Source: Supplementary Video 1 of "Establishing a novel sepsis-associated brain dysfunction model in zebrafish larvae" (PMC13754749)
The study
The authors inject bacterial lipopolysaccharide (LPS) into the peritoneal cavity of zebrafish larvae at 5 days post-fertilization as a model of sepsis, and examine the intestine and brain 24 h later.

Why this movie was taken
It is the control in a set of four movies of intestinal peristalsis; the other three are larvae given 0.5, 1 or 2 µg/mg LPS. Controls were injected with an equal volume of purified water. By the methods, larvae were then kept in 50 ng/mL Nile Red (a fluorescent dye) at 28°C for 24 h and filmed at 6 days post-fertilization on a fluorescence microscope. The frames, however, look like transmitted-light colour images, with no obvious fluorescence. Single panel: one larva from the side, trunk and part of the head in view. Frame interval, duration and scale are not given; many frames appear to be repeats.

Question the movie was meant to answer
What movement, if any, does the intestine of a control larva show, as a baseline for the LPS-injected larvae?

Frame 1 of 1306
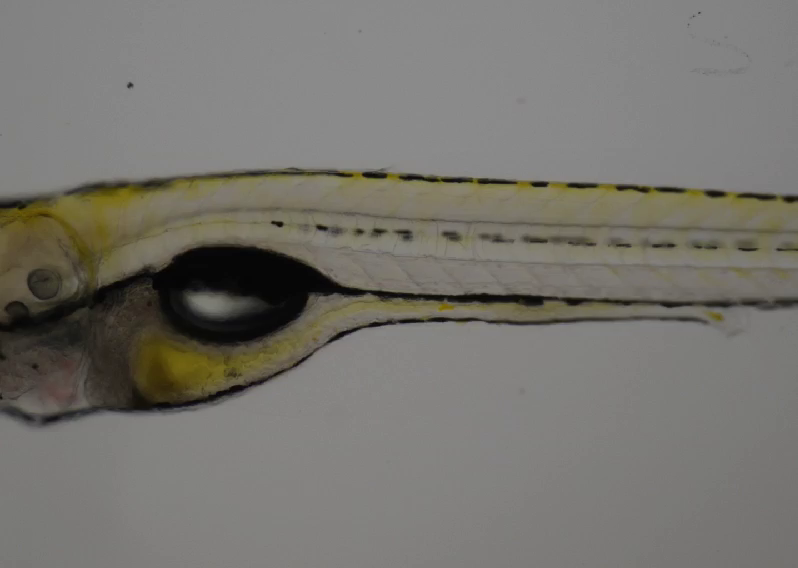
The larval gut is a tube of folded epithelium wrapped in smooth muscle, widest in the anterior bulb beneath the swim bladder and narrowing through mid- and hindgut to the vent. In other zebrafish work, by 6 days enteric neurons coordinate this muscle, with interstitial cells of Cajal helping to pace it, so that waves of contraction mix the bulb's contents and push material toward the anus. LPS could disturb this through inflammatory signals acting on muscle, neurons or epithelium; this water-injected larva is the baseline for that comparison.

The larva looks well developed: gas fills the swim bladder, the inner ear holds its otoliths, the myotomes are regular, and melanophores line the back, flank and belly. The pinkish region below the head is probably the blood-filled heart, and the brownish tissue ahead of the bulb probably liver. Strongly tinted material occupies the bulb region and continues more faintly along the gut, most likely bile-stained luminal content, though residual yolk or Nile Red could contribute. Behind the bulb the intestine is slender, with a small tinted deposit near the vent that may be waste. The gut shows no obvious distension, but one frame cannot tell whether its muscle is contracting or at rest.

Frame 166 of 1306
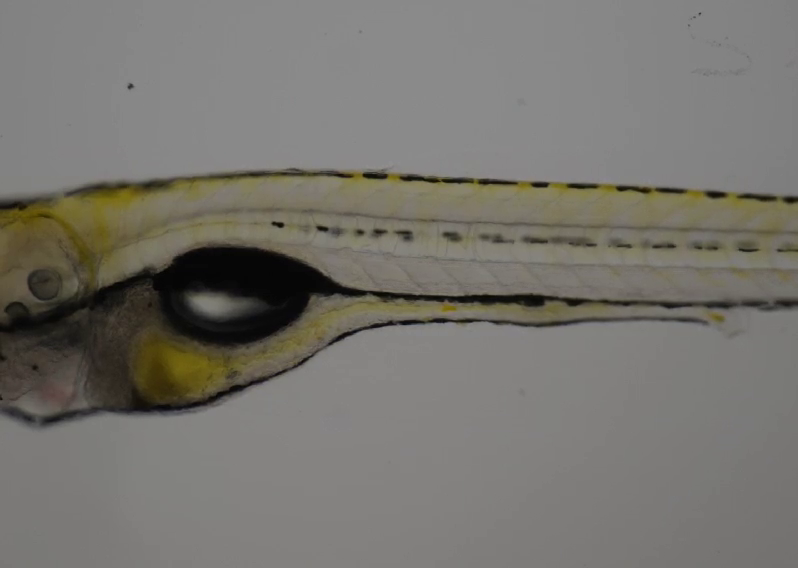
A ring of smooth-muscle contraction is probably running headward along the bulb. At the start the belly-side wall is drawn in at the junction of bulb and midgut. The indentation then moves forward beneath the swim bladder and lies just behind the small grey clump by the end, deepening to about 3-4 pixels, some 6-8% of the bulb's depth there. The wall ahead of it bulges slightly and tint thins around the clump, as it would if the squeeze pushes lumen contents out of the narrowed segment. The back keeps its outline, so body roll, drift or focus would not produce a travelling dent. In other 7-day larvae, waves in the anterior intestine also run mainly headward (PMC11611181), which would hold food in the bulb and mix it.

Behind the midgut, a shallow swelling of the gut moves the opposite way, tailward, so this hindgut is active too. The bright midgut deposit shifts only slightly tailward and the vent deposit stays near its place, with nothing expelled. The pink area in the presumed heart varies rapidly, as expected with filling and emptying.

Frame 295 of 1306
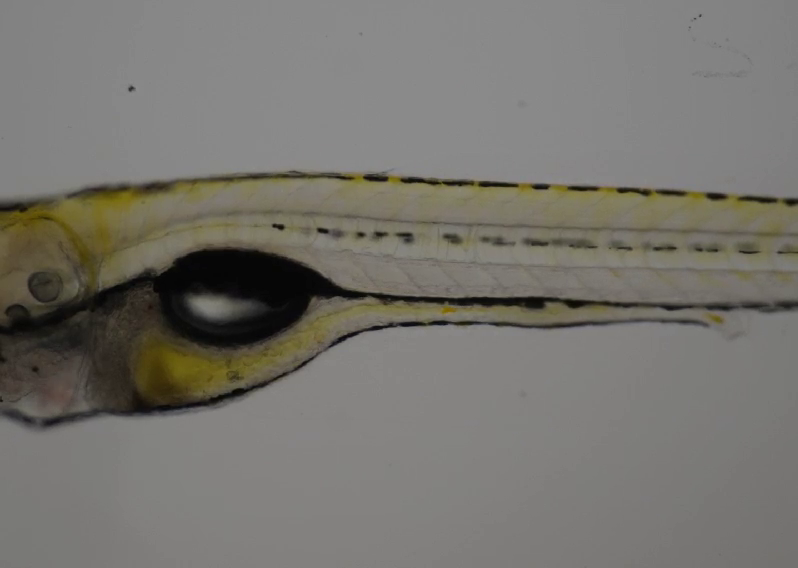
The contraction probably continues headward and fades over the strongly tinted mass, letting the bulb behind it refill. The indentation passes the clump, becomes shallow, and reaches the mass while the wall beneath the clump relaxes outward again. Tint that thinned around the clump returns, as lumen contents would flow back once the ring has passed. The clump changes from a faint smudge to a more defined, ring-like outline at nearly the same place, so it may turn in this flow or simply be less squeezed; focus could sharpen it too. A squeeze that travels forward and then releases mixes contents against the absorptive epithelium while keeping them in the bulb.

In the hindgut, the shallow swelling carries on tailward, its crest advancing along the outer wall. This probably marks contents or a relaxed segment ahead of a weak anterograde contraction. Both bright deposits stay close to their places and nothing leaves the vent, so propulsion here does not yet amount to expulsion.

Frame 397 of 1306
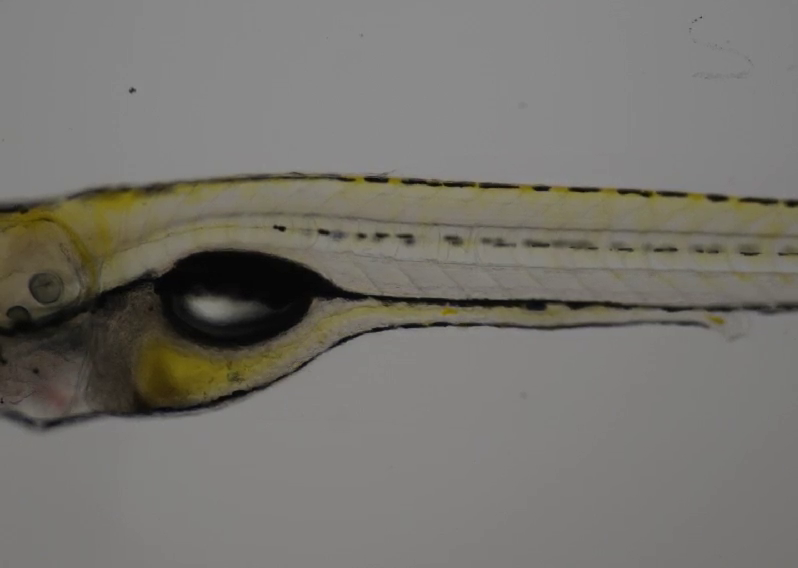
The bulb is between squeezes near the clump, while the next contraction begins at the junction with the midgut. The wall beneath the clump stays relaxed and tint remains around it, as expected of a segment that has refilled after a contraction. The clump alternates between a ring-like outline and a blurred smudge without moving steadily in either direction, so its sharpening earlier was one phase of a fluctuation; small focus changes could contribute. By the end the wall at the rear of the bulb is drawn in again by about a pixel, where the previous indentation was at the start of the film. That suggests the junction region repeatedly starts the headward waves.

The hindgut swelling advances farther tailward and stays shallow, consistent with a weak anterograde wave. The midgut and vent deposits barely move and nothing is expelled. The pink area in the presumed heart varies in shape and intensity within the slowly drifting body, consistent with filling and emptying.

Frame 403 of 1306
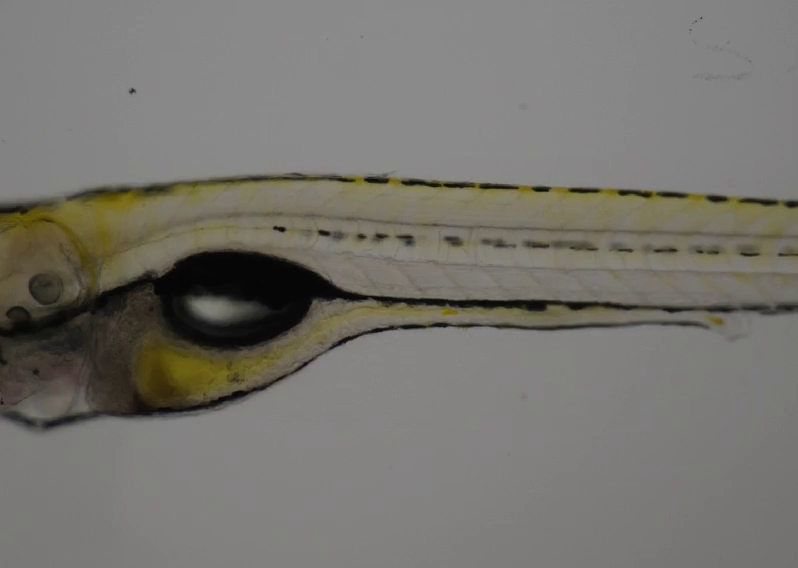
The heart is probably moving blood through its chambers, while the gut wall hardly changes over this very short stretch. The belly-side part of the presumed heart starts strongly pink and then fades while a part nearer the liver strengthens, as expected if blood is shifting between chambers. The trunk jolts slightly and mostly returns, and a speck in the medium moves with it, so the whole preparation shifted rather than the gut contracting.

In the bulb, the clump looks less distinct at the end and the tint around it marginally paler, but tint in the trunk pales slightly too, so image rendering may explain it.

The shallow indentation at the junction of bulb and midgut is still there and scarcely moves, and the hindgut swelling holds its position. The midgut and vent deposits stay put. Smooth-muscle waves travel much more slowly than heartbeats, so an interval this short catches the gut almost frozen within a wave rather than at rest.

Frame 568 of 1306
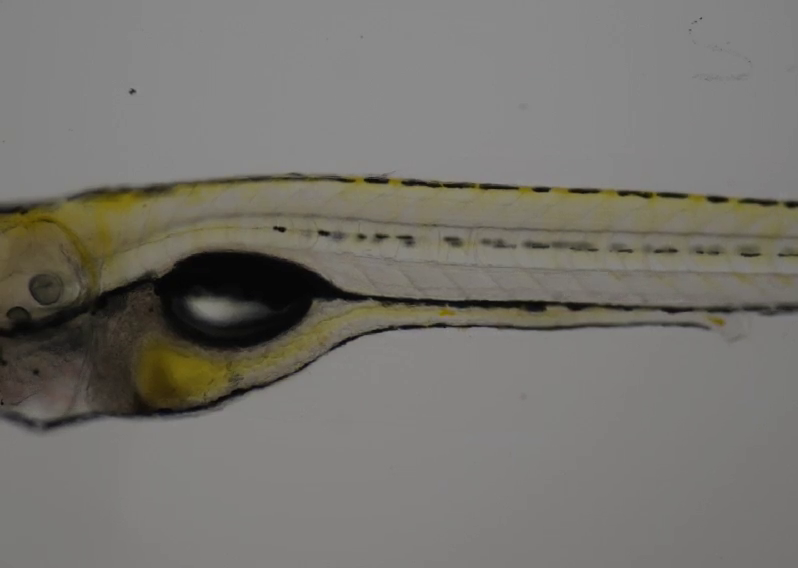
A second contraction probably sweeps headward from the midgut junction to the clump. The drawn-in part of the belly wall moves forward beneath the swim bladder and deepens to about 4 pixels, roughly 8% of the bulb's depth, just behind the clump. As it arrives, the tinted contents around the clump give way to paler lumen and the tinted mass looks more compact, as if fluid were squeezed out of the narrowed segment. The folds behind it also stand out more, probably because the wall bunches. The clump itself stays in place. About 410 frames separate this squeeze from the previous one at the same point, some 40 cycles of the presumed heart. If the heart beats near 190 per minute, as in other larvae of 5-7 days (PMC11413934), that is about 13 s.

The hindgut swelling continues tailward but fades before it reaches the vent, so this weak anterograde wave expels nothing. The midgut deposit sits very slightly headward of where it was, and the vent deposit moves only slightly. The pink area in the presumed heart continues to vary, consistent with ongoing circulation.

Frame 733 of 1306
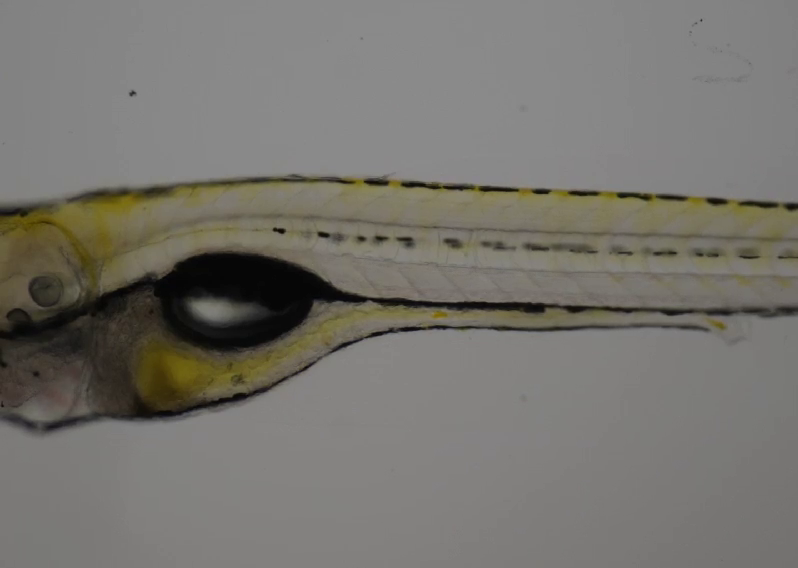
The second contraction probably passes on into the strongly tinted mass, and the midgut is drawn headward behind it. The indentation leaves the clump and reaches the front part of the bulb, while the wall behind it springs back outward. Tint returns around and behind the clump, so the bulb refills in the wake of the ring as it did after the first. The clump sharpens into a ring and edges a few pixels tailward, as a particle would if fluid leaked backward through the passing squeeze, although focus could also sharpen it.

The midgut deposit moves headward by about 6 pixels, a quarter of the gut's local depth, while the trunk pigment and hindgut stay put. The gut texture around it shifts the same way, though less. This makes movement of the gut wall itself, perhaps shortening by longitudinal muscle, more likely than a single particle drifting in the lumen, and rules out fixed skin pigment. It may prepare the next headward wave, but that is a guess. The vent deposit barely moves and nothing is expelled.

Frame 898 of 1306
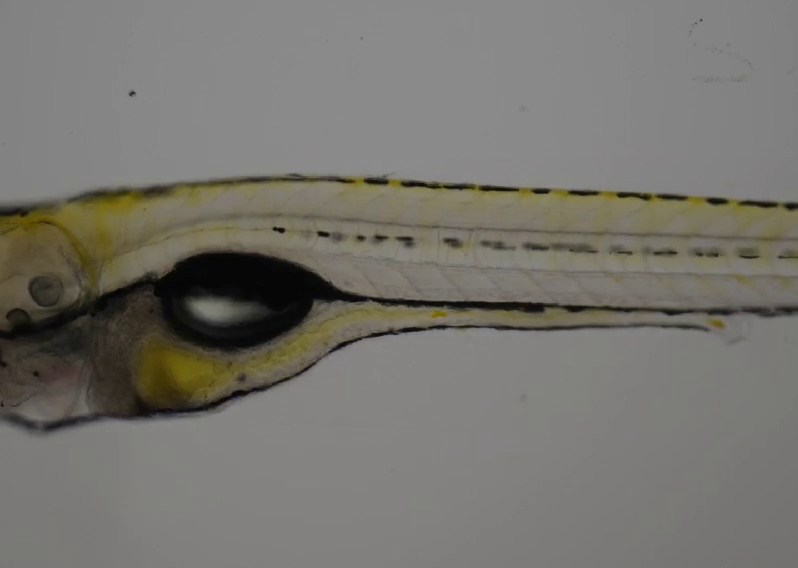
A third contraction probably runs headward along the rear bulb while the anterior midgut swells behind it. The indentation becomes clear beneath the rear of the swim bladder and reaches the clump, deepening to about 3-4 pixels. Tint thins around the clump on the belly side and remains along the swim-bladder side, and the clump shrinks to a compact dark spot slightly farther tailward, as if squeezed or turned end-on by backward leakage through the narrowing. The change in outline travels along the wall, which focus alone would not cause. This squeeze comes about 300 frames after the second, or some 30 cycles of the presumed heart.

Just behind the bulb, the midgut wall bulges outward by about 2-3 pixels, near a tenth of its depth, and the crest moves slowly tailward. The gut therefore sends waves both ways from near the junction, as other larvae do (PMC11611181). The midgut deposit continues headward at first, then starts back, ending only slightly ahead of where it began. Nothing is expelled.

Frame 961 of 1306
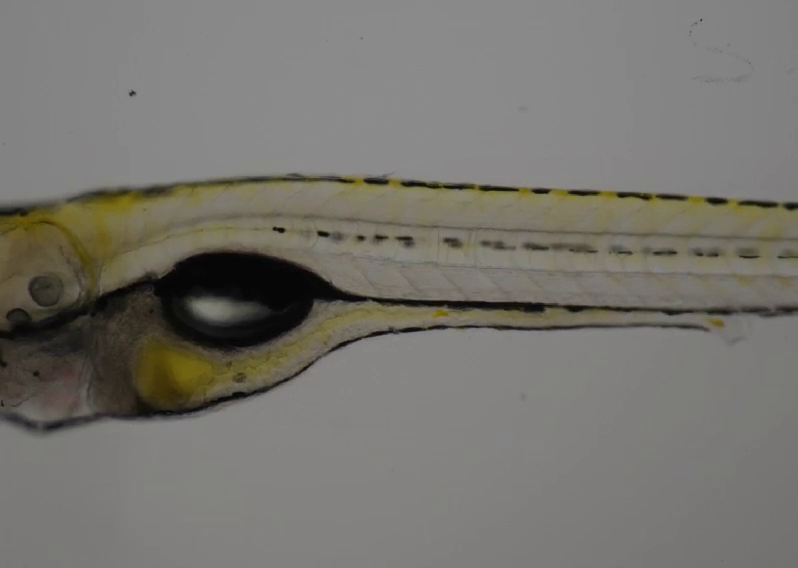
The third contraction probably moves off the clump toward the strongly tinted mass. The drawn-in wall shifts headward past the clump, keeping a depth of nearly 3 pixels, and the wall behind it rises outward by about 2. The clump opens from a compact dark spot into a flattened, ring-like outline and drifts slightly headward as the squeeze leaves it. Tint starts to return around it but pales ahead of it, between clump and mass, where the ring now lies. The mass is left with a sharper, scalloped rear edge, probably because the contracting wall folds the epithelium there; focus could add to the sharpness.

In the anterior midgut, the outward swelling edges tailward, and the midgut deposit moves back tailward by about 2 pixels as the wall relaxes from its headward shift. The vent deposit stays in place and nothing is expelled. The presumed heart's pink patch keeps changing in shape and strength, consistent with continuing blood flow.

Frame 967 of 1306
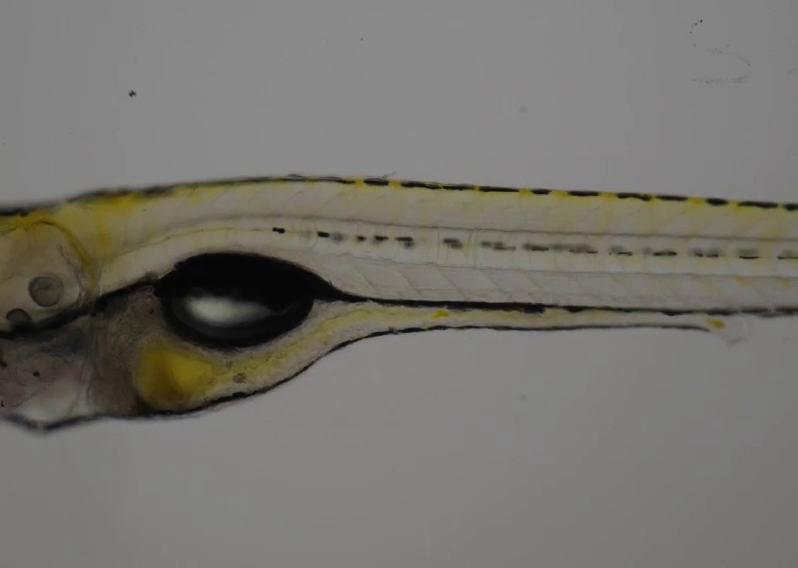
The heart is probably still moving blood between its chambers, while the gut holds its contracted shape over these few frames. The presumed heart's pink area fades quickly, much as before, and fits a chamber emptying, though one such change cannot establish a beat.

The body dips very slightly and comes most of the way back, and debris in the surrounding medium dips with it. That points to movement of the whole preparation rather than swimming or gut muscle. Relative to the trunk, the midgut and vent deposits stay put.

In the bulb, the indentation between the clump and the strongly tinted mass keeps its depth, as does the outward swelling behind it, and tint and clump are unchanged. The midgut swelling also holds. The gut muscle is therefore caught partway through a slow headward wave, not resting; the wave is too slow to advance visibly in a stretch shorter than one cycle of the presumed heart.

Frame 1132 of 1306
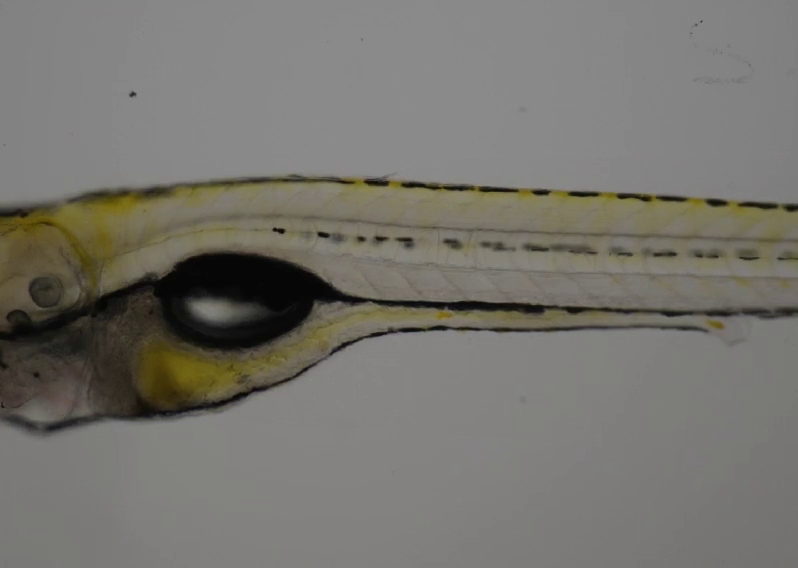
The third contraction probably finishes over the strongly tinted mass as a fourth arrives from behind. The earlier indentation creeps headward beneath the mass, tint refills around the clump, and then a new indentation forms at the rear of the bulb and nears the clump, about 2-3 pixels deep. Two rings are thus on the bulb at once, far enough apart for contents to pool between them. The clump edges a few pixels tailward and loses its ring-like outline, ending as an indistinct speck, as expected of a particle pushed back by fluid leaking through the new squeeze. The wall behind the fourth ring, at the junction with the midgut, bulges outward, so contents may be collecting there.

In the midgut the earlier swelling moves on tailward and fades, and a fresh one appears farther back. The midgut deposit moves tailward by about 3 pixels, recovering part of its headward shift. The vent deposit remains close to its place and nothing is expelled. The presumed heart's pink patch keeps strengthening and fading, consistent with continuing filling and emptying.

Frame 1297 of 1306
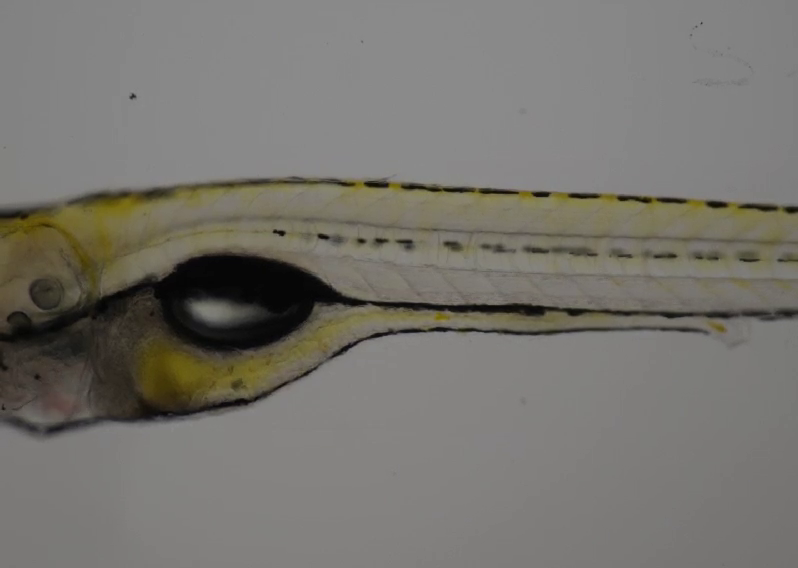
The fourth contraction probably drives the largest movement of the film, with a pulse of contents pushed headward into the rear bulb. The wall first pinches to a waist at the clump, while the bulb behind it balloons outward by more than 6 pixels, over a tenth of its depth. Tint floods this swollen part just behind the clump, and the crest of the swelling then moves headward past it as the waist travels on beneath the tinted mass. The clump becomes a compact dark oval and is carried several pixels toward the head and belly. Retrograde flow from the midgut entrance would fill the bulb this way. By the end the swelling is subsiding, with a second bulge at the junction behind it. This squeeze follows the third by about 290 frames, some 29 cycles of the presumed heart.

In the hindgut a new shallow swelling edges tailward, repeating the opposite direction of travel seen there earlier. The midgut deposit ends slightly headward and the vent deposit stays in place. This control's gut is thus rhythmically active, with headward waves on the bulb and weak tailward waves farther back, but it expels nothing.

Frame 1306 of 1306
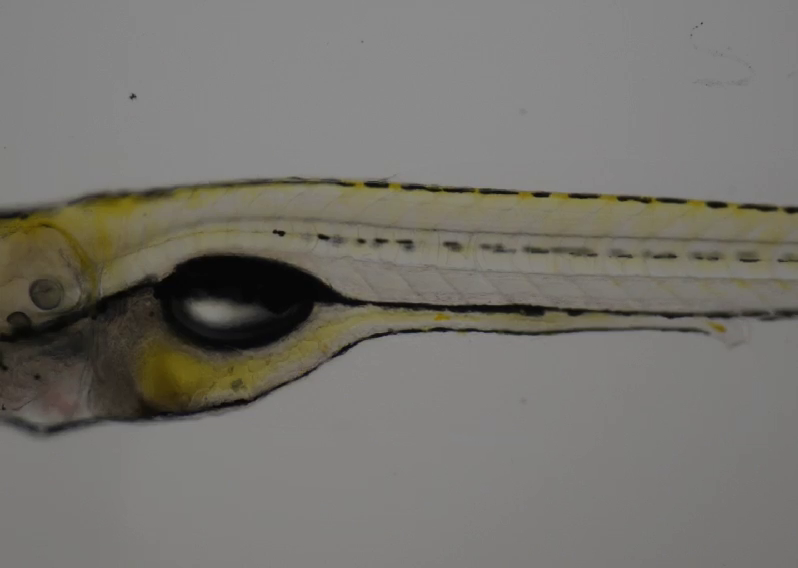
The heart appears to pass blood between its chambers and refill, while the gut finishes the film partway through a wave. The presumed heart's pink patch fades from its belly-side position, strengthens higher and nearer the liver, then returns to where it began, with the trunk almost still. The two regions have alternated like this throughout, about once every ten frames, which fits atrium and ventricle filling in turn.

If that is the beat, these nine frames hold about one cycle and the whole film about 130. At about 190 beats per minute, the rate in other larvae of 5-7 days (PMC11413934), the film would last roughly 40 s, and the headward bulb waves would come every 9-13 s. Anaesthetised 5-day larvae in other work show slower bulb contractions, about one every 28 s (PMC11602112), so the estimate depends on the assumed heart rate.

In the bulb, the rear swelling subsides a little and the clump holds its place. The midgut and vent deposits look a little deeper in tint, as does pigment elsewhere, so rendering is likelier than gut activity. Nothing is expelled.

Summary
Smooth muscle around the larval gut squeezes a folded epithelial tube, and in this control it does so rhythmically. Four shallow constrictions, each about 3-4 pixels deep (6-8% of the bulb's depth), travel headward along the bulb from near its junction with the midgut. They pass just behind the small clump at about frames 160, 568, 868 and 1156, then fade over the strongly tinted contents. Tint thins around the clump as each of the first three arrives and returns once it has passed, so the bulb is squeezed and refilled in turn. The fourth is followed by the largest event: the rear bulb balloons, fills with tint and sends the swelling headward (1180-1297).

Farther back, shallow swellings move tailward along the gut: one through the hindgut over 1-600, one in the anterior midgut over 750-1030, and another starting near 1000. The midgut deposit is drawn headward between about 570 and 840, with smaller shifts of the gut texture around it, and then partly returns. Nothing is expelled. The presumed heart's two regions alternate about every ten frames throughout.

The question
The movie answers the question for this larva: its gut makes repeated headward waves on the bulb and weaker tailward waves behind it, so the baseline is active motility that mixes and retains contents, without expulsion. Representative 7-day larvae elsewhere show the same division, mainly headward waves anteriorly and tailward ones in the midgut (PMC11611181). The waves show best in the belly outline at 1, 166, 397, 568, 733, 898, 1132 and 1240. They are not preparation drift, because debris and trunk move together and the back keeps its outline.

The bulb waves are 290-410 frames apart, or about 29-41 cycles of the presumed heart. Assuming about 190 beats per minute (PMC11413934), that is roughly one wave every 9-13 s. True timing needs the frame interval. The three LPS movies also show headward bulb waves and tailward waves farther back, so in these single larvae LPS does not abolish the pattern; any effect would have to be in rate, depth or coordination, and one larva per group cannot establish it.

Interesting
The last headward wave is followed by a swelling of over 6 pixels, larger than anything before. It may be a pulse of contents returned from the midgut into the bulb. I am confident of the swelling and its headward travel, less so of the flow. Fluorescent tracer in the lumen, filmed for several minutes, would show whether such pulses recur.

The midgut deposit and nearby gut texture shift headward just before and during the third bulb wave, while the gut farther back stays put. Longitudinal muscle shortening is one explanation; a luminal particle moving with the contents is another. I am confident of the displacement, moderately of wall movement. Calcium imaging of longitudinal and circular muscle would separate them.

Waves leave the region of the bulb-midgut junction in both directions. A shared pacemaker there, perhaps interstitial cells of Cajal or enteric neurons, is a guess. Blocking nerve activity with tetrodotoxin while mapping the outline would test whether neurons are needed, and comparing intervals with LPS would show whether inflammation slows the rhythm.

